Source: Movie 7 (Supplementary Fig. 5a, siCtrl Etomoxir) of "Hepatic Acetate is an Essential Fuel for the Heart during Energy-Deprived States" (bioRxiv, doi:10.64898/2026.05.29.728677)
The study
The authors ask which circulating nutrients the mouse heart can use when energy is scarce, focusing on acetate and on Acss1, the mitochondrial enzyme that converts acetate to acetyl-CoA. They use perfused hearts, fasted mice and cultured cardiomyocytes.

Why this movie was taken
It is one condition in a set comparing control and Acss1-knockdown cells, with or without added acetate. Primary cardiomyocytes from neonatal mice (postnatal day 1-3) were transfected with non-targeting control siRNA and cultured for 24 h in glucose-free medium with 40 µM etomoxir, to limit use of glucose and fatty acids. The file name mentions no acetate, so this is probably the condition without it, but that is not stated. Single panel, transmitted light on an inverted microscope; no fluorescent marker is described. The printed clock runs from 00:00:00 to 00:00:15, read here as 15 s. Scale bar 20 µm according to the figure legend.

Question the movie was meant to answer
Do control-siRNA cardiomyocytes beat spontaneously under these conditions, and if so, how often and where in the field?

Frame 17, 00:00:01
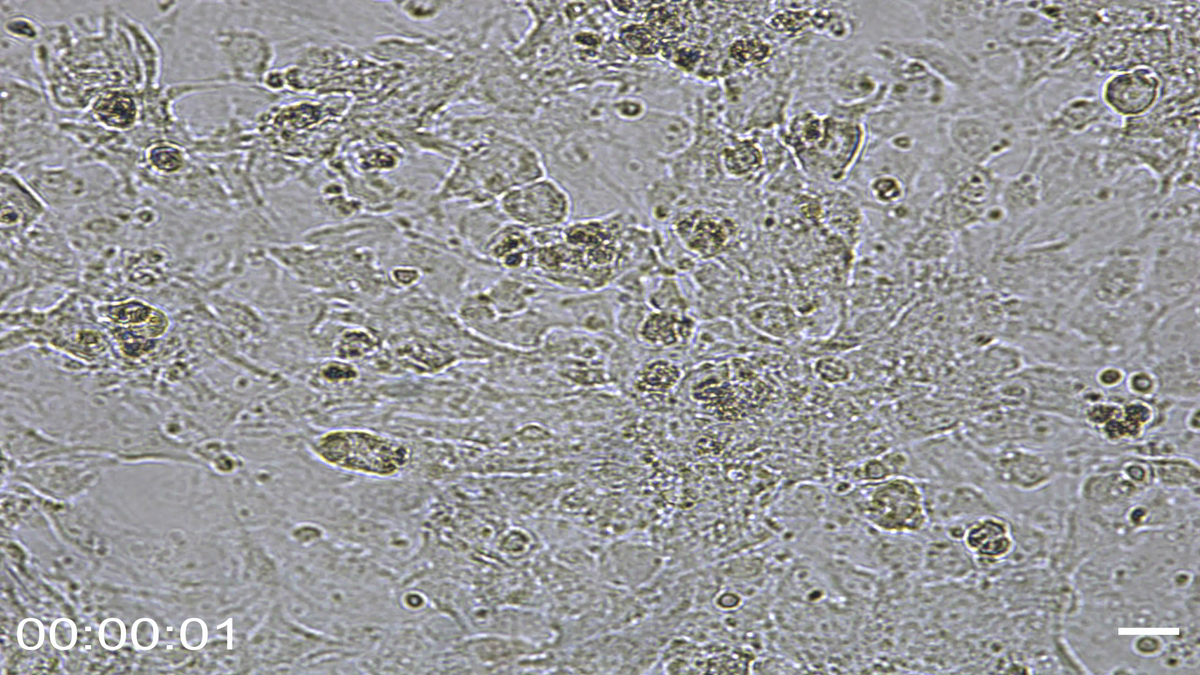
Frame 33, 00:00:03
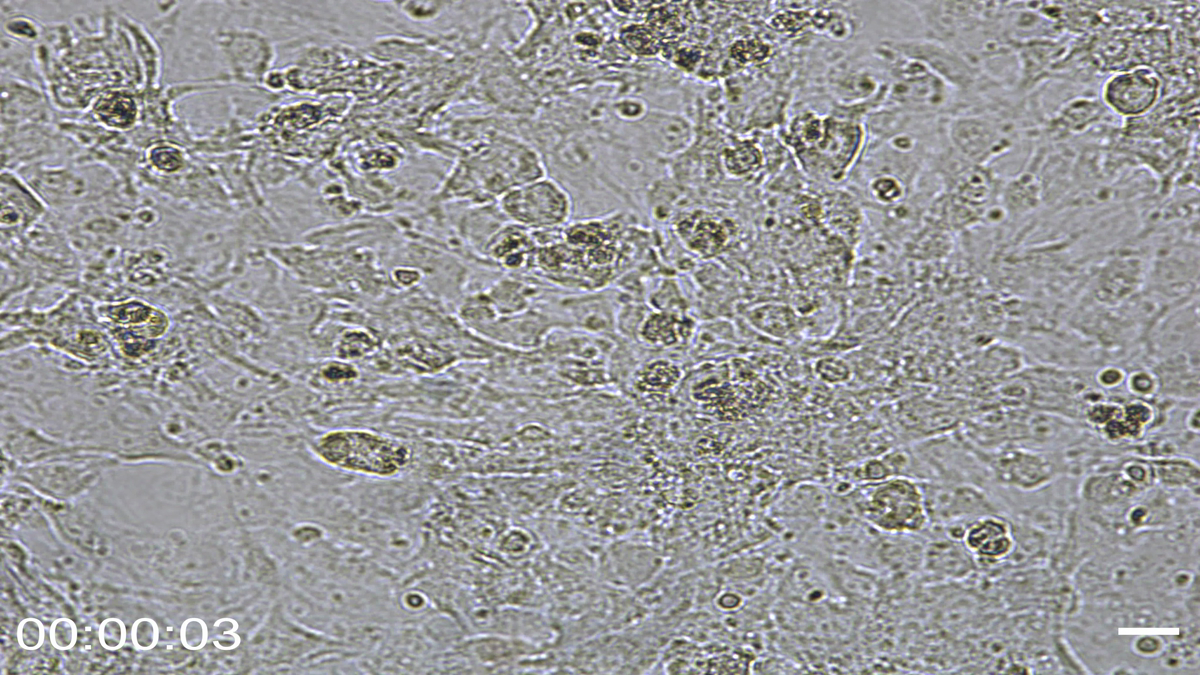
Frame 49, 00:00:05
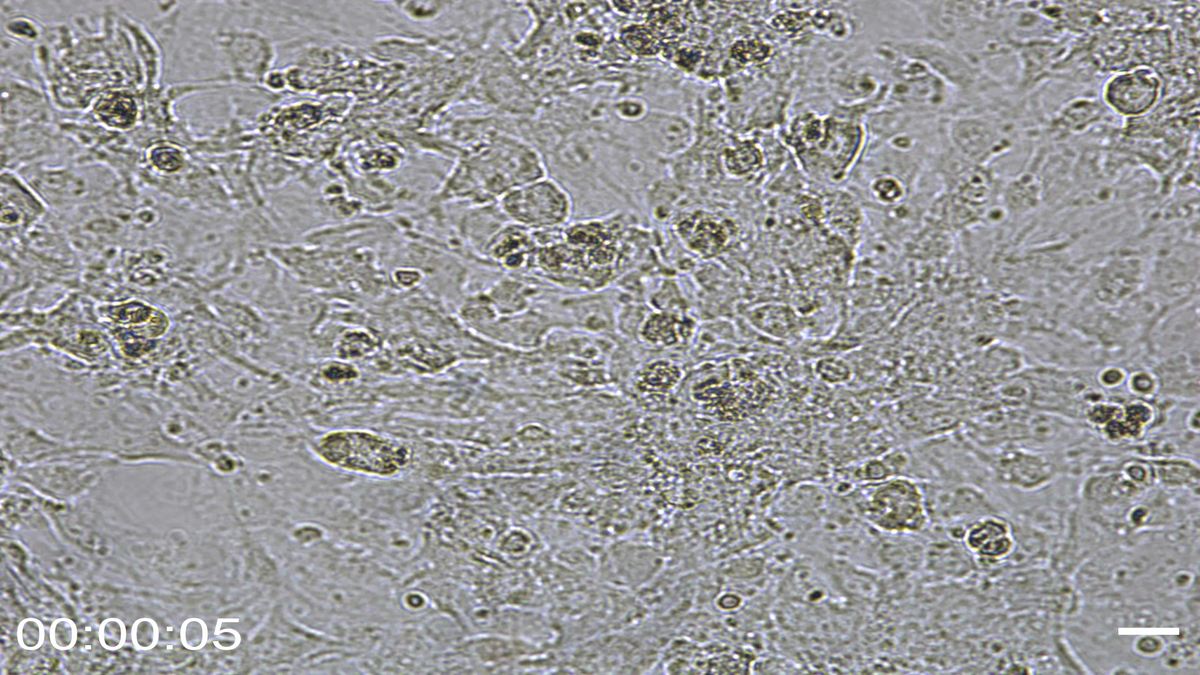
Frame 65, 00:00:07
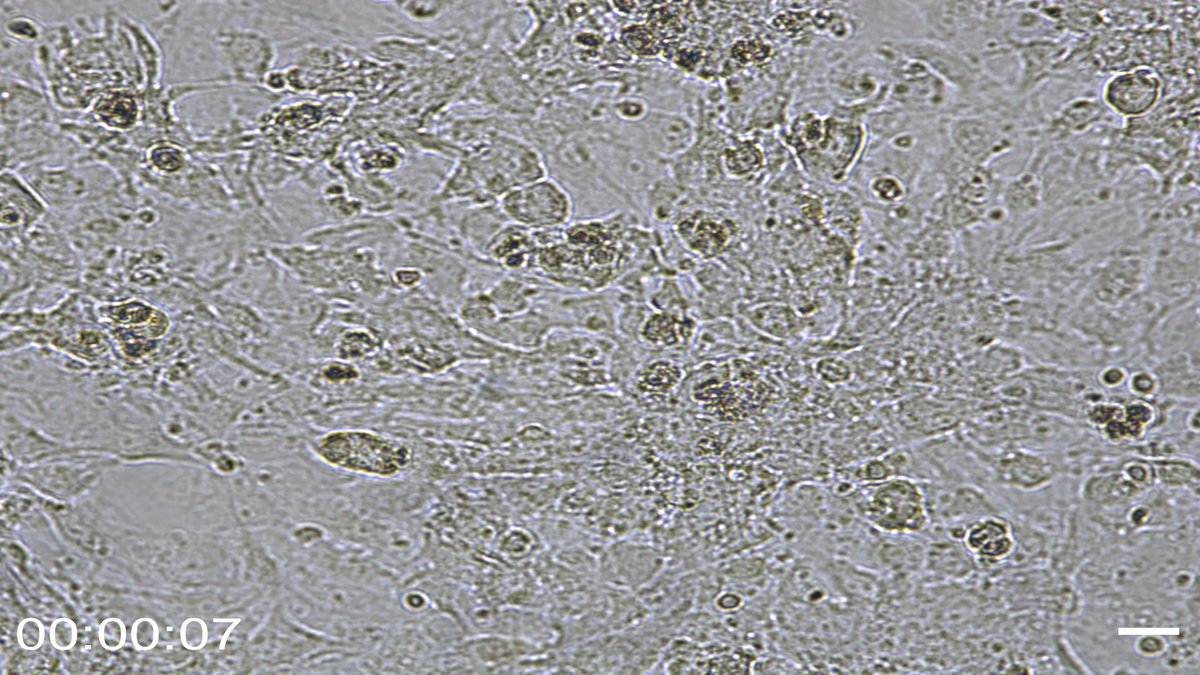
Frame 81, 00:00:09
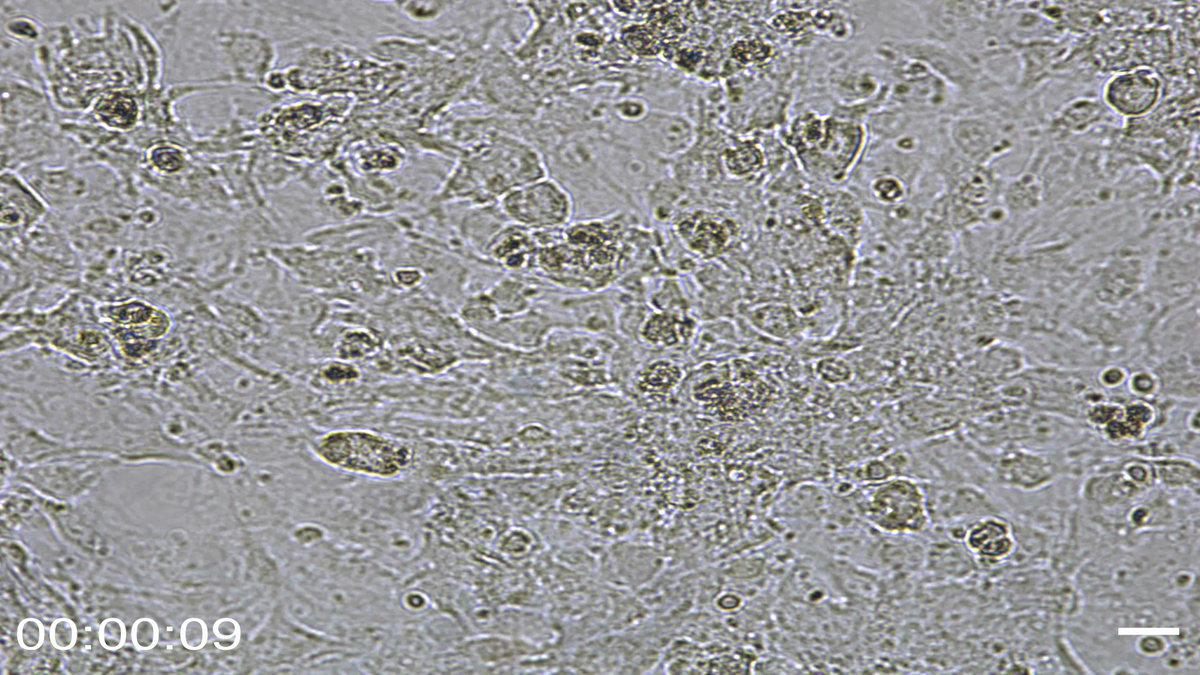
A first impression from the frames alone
The 'irregular' twitches fit a regular slow clock of about 2.3 s with missed beats. The notes measured twitches at about 1.4, 3.6, 8.4 and 10.7 s and called them too uneven for a steady pacemaker. The gaps are about 2.2, 4.8 and 2.3 s, so the long gap is close to twice the short ones. A period of about 2.33 s, with one beat missing near 6.1 s, places all four twitches within about one frame (0.12 s). The same clock puts another missing beat near 13.0 s, when the notes report quiet, and the next near 15.4 s, essentially the last frame, where the notes report a faint shift of this spot cut off by the end of the movie. Inference: the cell may keep a slow, regular trigger while some cycles fail to give a visible contraction, through exit block, subthreshold depolarisation or failed calcium release. Energy stress would then act on coupling between trigger and contraction as well as on rate. The pattern was found after the event, from four twitches and one incomplete shift, so chance remains a serious alternative. The frames do not show whether a weak event occurs in the gaps.

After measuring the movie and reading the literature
Two movement patterns, not one skipping heart-cell clock
At one spot in a starved heart-cell culture, five twitches that looked like one slow clock with missed beats are two different movements (two twitches each, plus one combining both), so they need not come from one cell, and the apparent clock cannot be told from chance.

The tests that would decide this, minutes of recording with calcium or voltage dyes and marked cell borders, cannot be run on a 15 s transmitted-light movie. The timing test that can be run came out against the clock.

After a day without glucose and with etomoxir this control culture is almost still. At one border beside a smooth cell the cytoplasm tugs four times, and a fifth tug starts in the last frame. The first reader proposed a steady 2.3 s trigger that sometimes fails to produce a contraction.

The twitches are real. With drift and vibration removed they stand at frames 13, 31, 72, 91 and 128, three to nine times above the largest quiet frame. A 2.32 s period fits all five to about one frame, but random times fit some period as well in 12% of trials for four events and 5-7% for five. The two predicted missed beats are silent; a tug one fifth the size of a small twitch would have been detected over 90% of the time. Silence does not separate a failed beat from no beat.

These are also not repeats of one movement. All five events fall into two patterns: A at 13 and 72, B at 31 and 128, and both at 91. Maps match within pairs (r=0.96) and not between them. One pattern plus measured noise never came close in 5,000 draws. Frame 91 is a weighted sum of A and B in displacement (R2=0.97), though only 43% in raw pixel differences. Two contractile units or foci are the simplest reading; intervals pooled from two say little about one pacemaker. Whether they are two cells or two parts of one is untested, and so is their independence: one joint firing is expected by chance in 10-20% of draws.

Movie 2 (etomoxir, 6 h) shows a related case: nine events split into two interleaved groups centred on different places, pulling the tissue between them in opposite directions; pooled, they fit no clock. A site in Movie 11 keeps one pattern through four twitches about 4.4 s apart. Movie 10 has too few events and Movies 6 and 8 beat too fast to test. So two patterns appear in 2 of the 3 movies where the test applies, counting this one.

The paper plots mean rate only (Fig S5B). Uneven, out-of-step beating of cardiac cells is known. The practical point, an inference from this one spot and one strip, is that beats counted per spot in starved cultures can pool separate units.

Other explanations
1. One regular 2.3 s trigger with missed beats in one cell. For: residual about one frame. Against: p=0.05-0.12 with a period chosen afterwards; consecutive 'beats' are different movements; no tug above about 20% in the gaps. About 5%.
2. One shared slow trigger with two followers that each fail on some cycles (A, B, none, A, A+B, none, B). For: fits timing and patterns. Against: timing no better than chance, one failure rule per unit, trigger not visible. About 10%; overlaps with the best explanation.
3. One cell with local contractions at two places (A, B) and one full twitch (91). For: 91 is the largest and shortest; pixel misfit of 91. Against: no calcium signal; 128 truncated. About 35%; a form of the two-foci reading.
4. Vibration or compression. Row-banded jolts occur at frames 9-11, 40, 70, 82, 109, but the twitches are local and survive row correction. Under 3%.
5. Missed beats lost to undersampling at 8.4 frames/s. Frame 91 lasts one frame, so a brief weak twitch could be missed. About 5%.

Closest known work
Nearest opened: PMC8178324 (in part), video displacement of isolated mouse primary cardiomyocytes and clusters, with cell-to-cell differences in interval and fluctuation before synchronising. Same: optically measured, heterogeneous spontaneous beating. Differs: no energy stress; no separation of two movements at one spot in the passages read. What is left as new is a small case: two movement patterns pooled at one spot under etomoxir without glucose.
PMC13174630 (in part): sinoatrial tissue with dormant cells, local calcium waves and incoherent firing. Same idea of units out of step; different tissue and readout.
PMC9842683 (in part): asynchronous calcium waves and oscillatory contraction among myocytes after saponin. Differs: permeabilised adult heart, high frequency.
Abstracts only: PMC3123623, PMC5684290, PMC4445302.
Eight searches (22-24 and 25-27 are three each) found no report of interval multiples or alternating units in this condition.

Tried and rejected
Raw frame differences were dominated by field jolts and drift; plain tile flow showed row bands, removed by row-wise subtraction. The first projection on frame 128 failed because its baseline included itself; redone. Sub-threshold tugs in the predicted gaps: none. Looping trajectory: rejected by stable direction within each twitch. Quiet-frame pair correlations of the small tile vector range widely (99% about 0.72), so the split was retested against a one-template null and held. The A/B templates use the same events, so R2 for 13, 31, 72 and 128 is partly circular. Coincidence of A and B at frame 91: not distinguishable from chance. One other cell twitched once, at frame 16 near x720-790, y310-350, outside the proposed clock. Not possible here: minutes-long recording, calcium or voltage, marked cell borders.

